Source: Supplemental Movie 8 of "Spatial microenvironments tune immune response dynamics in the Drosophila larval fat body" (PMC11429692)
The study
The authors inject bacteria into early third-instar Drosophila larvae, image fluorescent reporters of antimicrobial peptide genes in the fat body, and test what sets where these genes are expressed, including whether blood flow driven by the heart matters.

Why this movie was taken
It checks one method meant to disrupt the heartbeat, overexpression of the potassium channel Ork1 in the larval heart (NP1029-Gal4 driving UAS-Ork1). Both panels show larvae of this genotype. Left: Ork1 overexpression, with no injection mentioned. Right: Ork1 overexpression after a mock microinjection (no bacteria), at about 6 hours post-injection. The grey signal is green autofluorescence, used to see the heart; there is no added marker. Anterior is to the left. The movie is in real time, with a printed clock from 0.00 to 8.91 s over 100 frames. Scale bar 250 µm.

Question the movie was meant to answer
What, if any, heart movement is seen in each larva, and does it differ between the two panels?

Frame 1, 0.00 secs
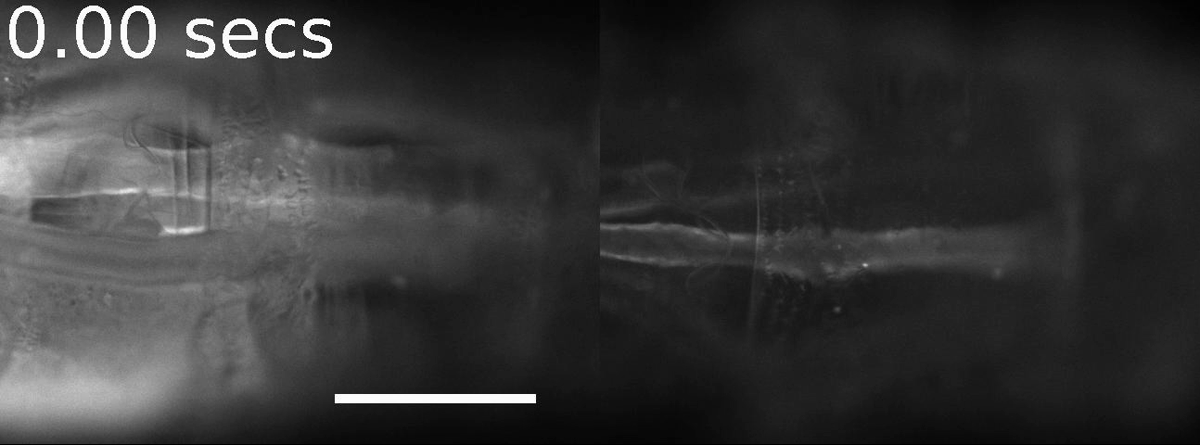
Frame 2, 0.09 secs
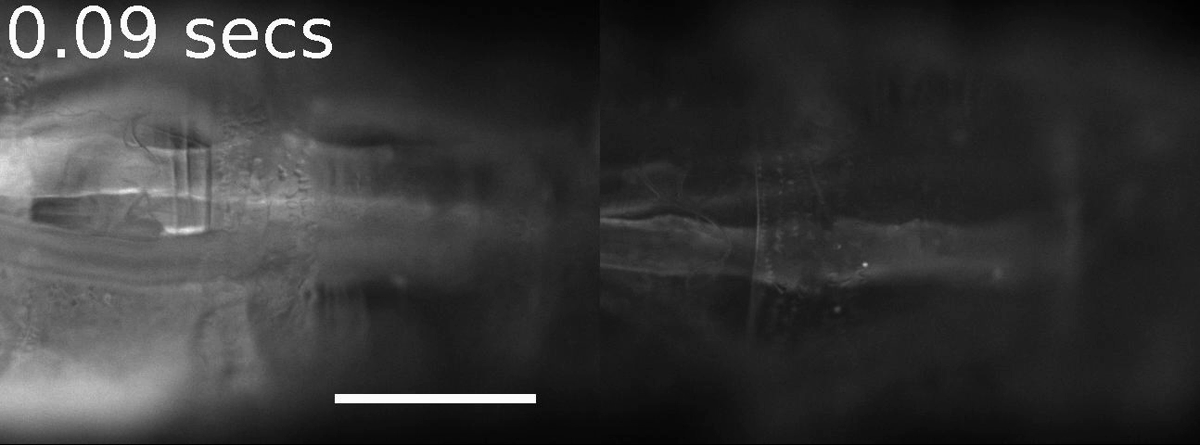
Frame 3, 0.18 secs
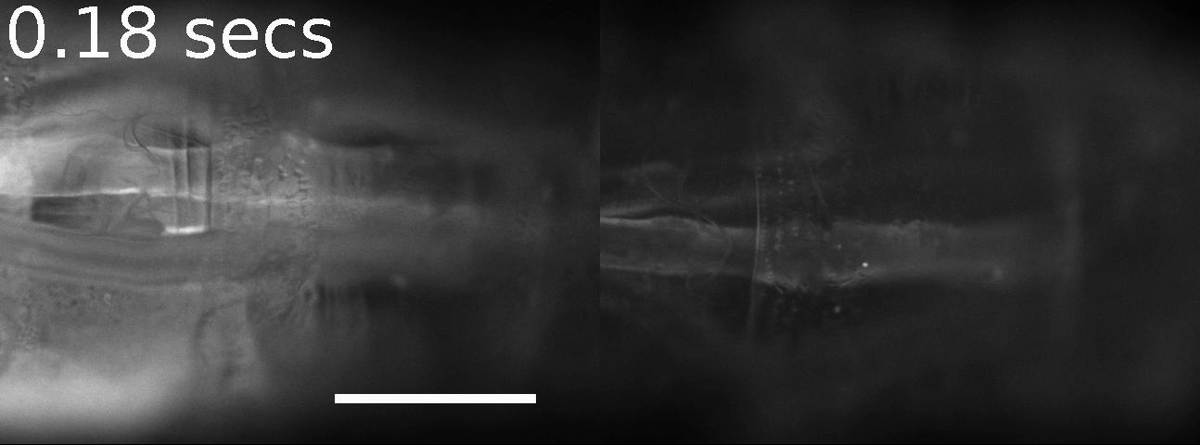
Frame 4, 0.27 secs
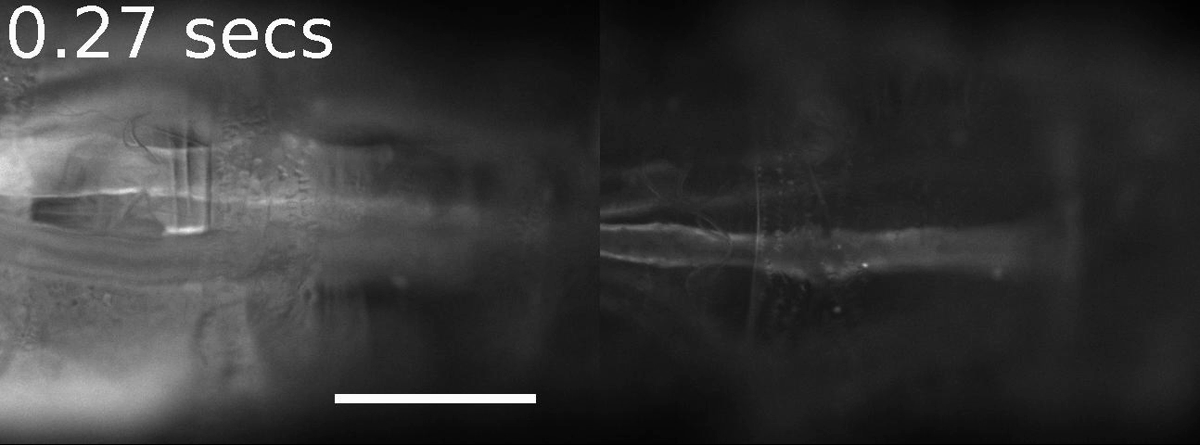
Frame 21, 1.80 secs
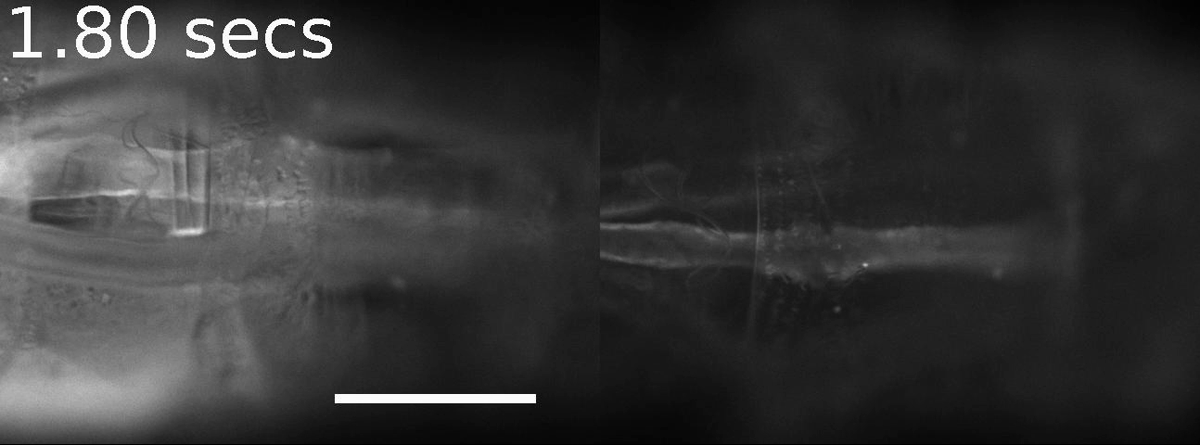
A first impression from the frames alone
A heart meant to be silenced by Ork1 beats steadily at full stroke, while the uninjected Ork1 larva shows no visible beat. Seen: the mock-injected heart narrows and widens (about 50 to 70 µm) through the whole movie, 35 beats at about 0.255 s by the earlier count, with matching outlines early and late. No midline structure in the uninjected larva shows this cycle. Known: an open potassium leak should hold cardiomyocytes too negative to fire. A partial block might be expected to give weak, slow or irregular beats, so a near-normal rhythm is notable. It looks more like all-or-none escape than graded weakening. Inference: the possibilities include low or absent Ork1 in this animal, compensation by the cardiomyocytes, recovery after wounding (for example through changed hemolymph potassium), or a genotyping error. If it recurs, any fat-body result using this driver needs beating checked in each animal.

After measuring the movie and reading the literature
Silenced fly heart beats again after mock injection
In the one mock-injected larva filmed, a heart that an extra potassium channel should have stopped beats steadily at about 3.9 beats per second, while the one uninjected larva filmed shows no fast beat; the paper already reports this restart and says its cause is unknown.

What could not be tested comes first. The movie shows two larvae, one of each kind, at one time each. It holds no animal filmed before and after injection, and I found no ether-only or unwounded time-matched Ork1 control in the paper. Cause and mechanism are therefore untested here.

The larval heart is a muscle tube that sets its own rhythm. Overexpressing the leak channel Ork1 should hold its cells too negative to fire. Yet the one mock-injected larva beats at 3.92-3.93 Hz at six of six positions, 35 beats in 8.91 s, narrowing the tube by 31-41%. Folding on the period explains 90% of the variance. No frames repeat, and the signal is confined to the tube.

The one uninjected larva has no such beat. Its beat-band score is 1.29 against 268, and wall-gap tracking gives 2.9-6.1 against 1970. An artificial beat stood out at 1.2 µm per wall; at 0.6 µm it showed only in a subregion. Two measurements cut against calling this heart motionless: slow gap changes at 0.56-1.22 Hz and a weak excess at 1.78 Hz. Body movement could produce both, but a slow or out-of-focus beat is not excluded.

In the control movie the same measurement finds 3.57 Hz in one wild-type larva and no beat in one myosin-knockdown larva. The restarted rate is therefore ordinary. Whether the stroke is full was not tested.

The best explanation is the authors' own. Ork1 stops the heart and something in the injection procedure lets it start again. They report restart from about 3 hours after bacteria or mock injection, steady by 6 hours in the majority of larvae, mechanism unknown. They changed to myosin knockdown for this reason. Mock injection suffices, so bacteria are not needed. A wrong genotype is less likely, given those reports and the grouping by heartbeat at injection. A fall in Gal4 output with temperature remains open, because the related protocol changes temperature, and so does an aftermath of ether.

The nearest outside paper I opened, PMC12386602, finds that larval hearts expressing ORK1 under Hand-Gal4 still beat, so cardiac Ork1 is not an absolute silencer. PMC11943570 shows endotoxin depolarising ORK1 muscle, but needs endotoxin. Nine searches gave no other report of injection restarting an Ork1-stopped heart. The finding is real and already in the source paper; I add only a rate, a width and a detection limit.

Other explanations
1. Loss of Gal4/Ork1 output with temperature or age rather than injection: about 0.15. For: the Mhc scheme steps 29, 25, 18, 22 °C, and Gal4 is weaker when cooler (established knowledge). Against: larvae were scored as lacking a heartbeat at injection and elimination is said to last throughout the larval stage. The Ork1 temperature schedule is not stated; no unwounded time-matched control was found.
2. Wrong genotype or low Ork1 in this one larva: about 0.1. For: unlabelled panels, n = 1. Against: restart reported in the majority of larvae, in both E. coli and mock groups.
3. Imaging artefact in the right panel: below 0.01.
Separately, about the LEFT panel (these can coexist with the main explanation):
4. Quiet because of ether rather than Ork1: about 0.05. For: ether is used for immobilisation and some larvae lost the heartbeat after ether. Against: reported elimination throughout the larval stage.
5. Beating slowly, or out of focus: about 0.1-0.15. For: slow gap changes at 0.56-1.22 Hz and a weak 1.78 Hz excess. Against: whole-body motion at similar frequencies, and no beat-band signal.
6. Mechanisms within the main explanation (channel removal, sodium leak, raised hemolymph potassium, aftermath of ether): cannot be separated here.

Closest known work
PMC11429692 (opened, source): the same finding, movie and contrast. Left as new: only a rate, a width and a detection limit for one larva of each kind.
PMC12386602 (opened), nearest outside paper: Hand-Gal4 driving ORK1 in larval hearts, which still beat, on average faster than UAS-ORK1 controls, in dissected preparations. Same: cardiac ORK1 does not always silence the larval heart. Differs: driver, UAS line and preparation, and no arrest followed by restart. It also notes that compensation can reverse effects of altered expression over development.
PMC11943570 (opened): in body-wall muscle ORK1 hyperpolarises (-76 against -61 mV); LPS then causes a delayed depolarisation through sodium leak. Differs: skeletal muscle, needs LPS, whereas mock injection suffices here.
PMC5362267 (search result only, not opened): K2P channels in adult fly heart function.
Lalevée et al. 2006, 'Control of cardiac rhythm by ORK1': seen only as a reference entry, not opened.

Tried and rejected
Conduction direction: width phase hinted at a small gradient, dominant-mode phase was non-monotonic within about ±7 ms; dropped. A 3.25 Hz second rhythm: fits an aliased second harmonic. Hidden fast beat on the left: not found by two methods, with synthetic and real positive controls. Slow beat on the left: weak slow gap changes exist and could not be separated from body motion; registration barely reduced them. Repeated frames: none. Bacteria as a necessary trigger: rejected on the authors' mock result. Wild-type stroke comparison: not made; in that movie the tracheae, not the heart wall, are sharp. The supplied kymograph samples mostly the printed clock and was not used.

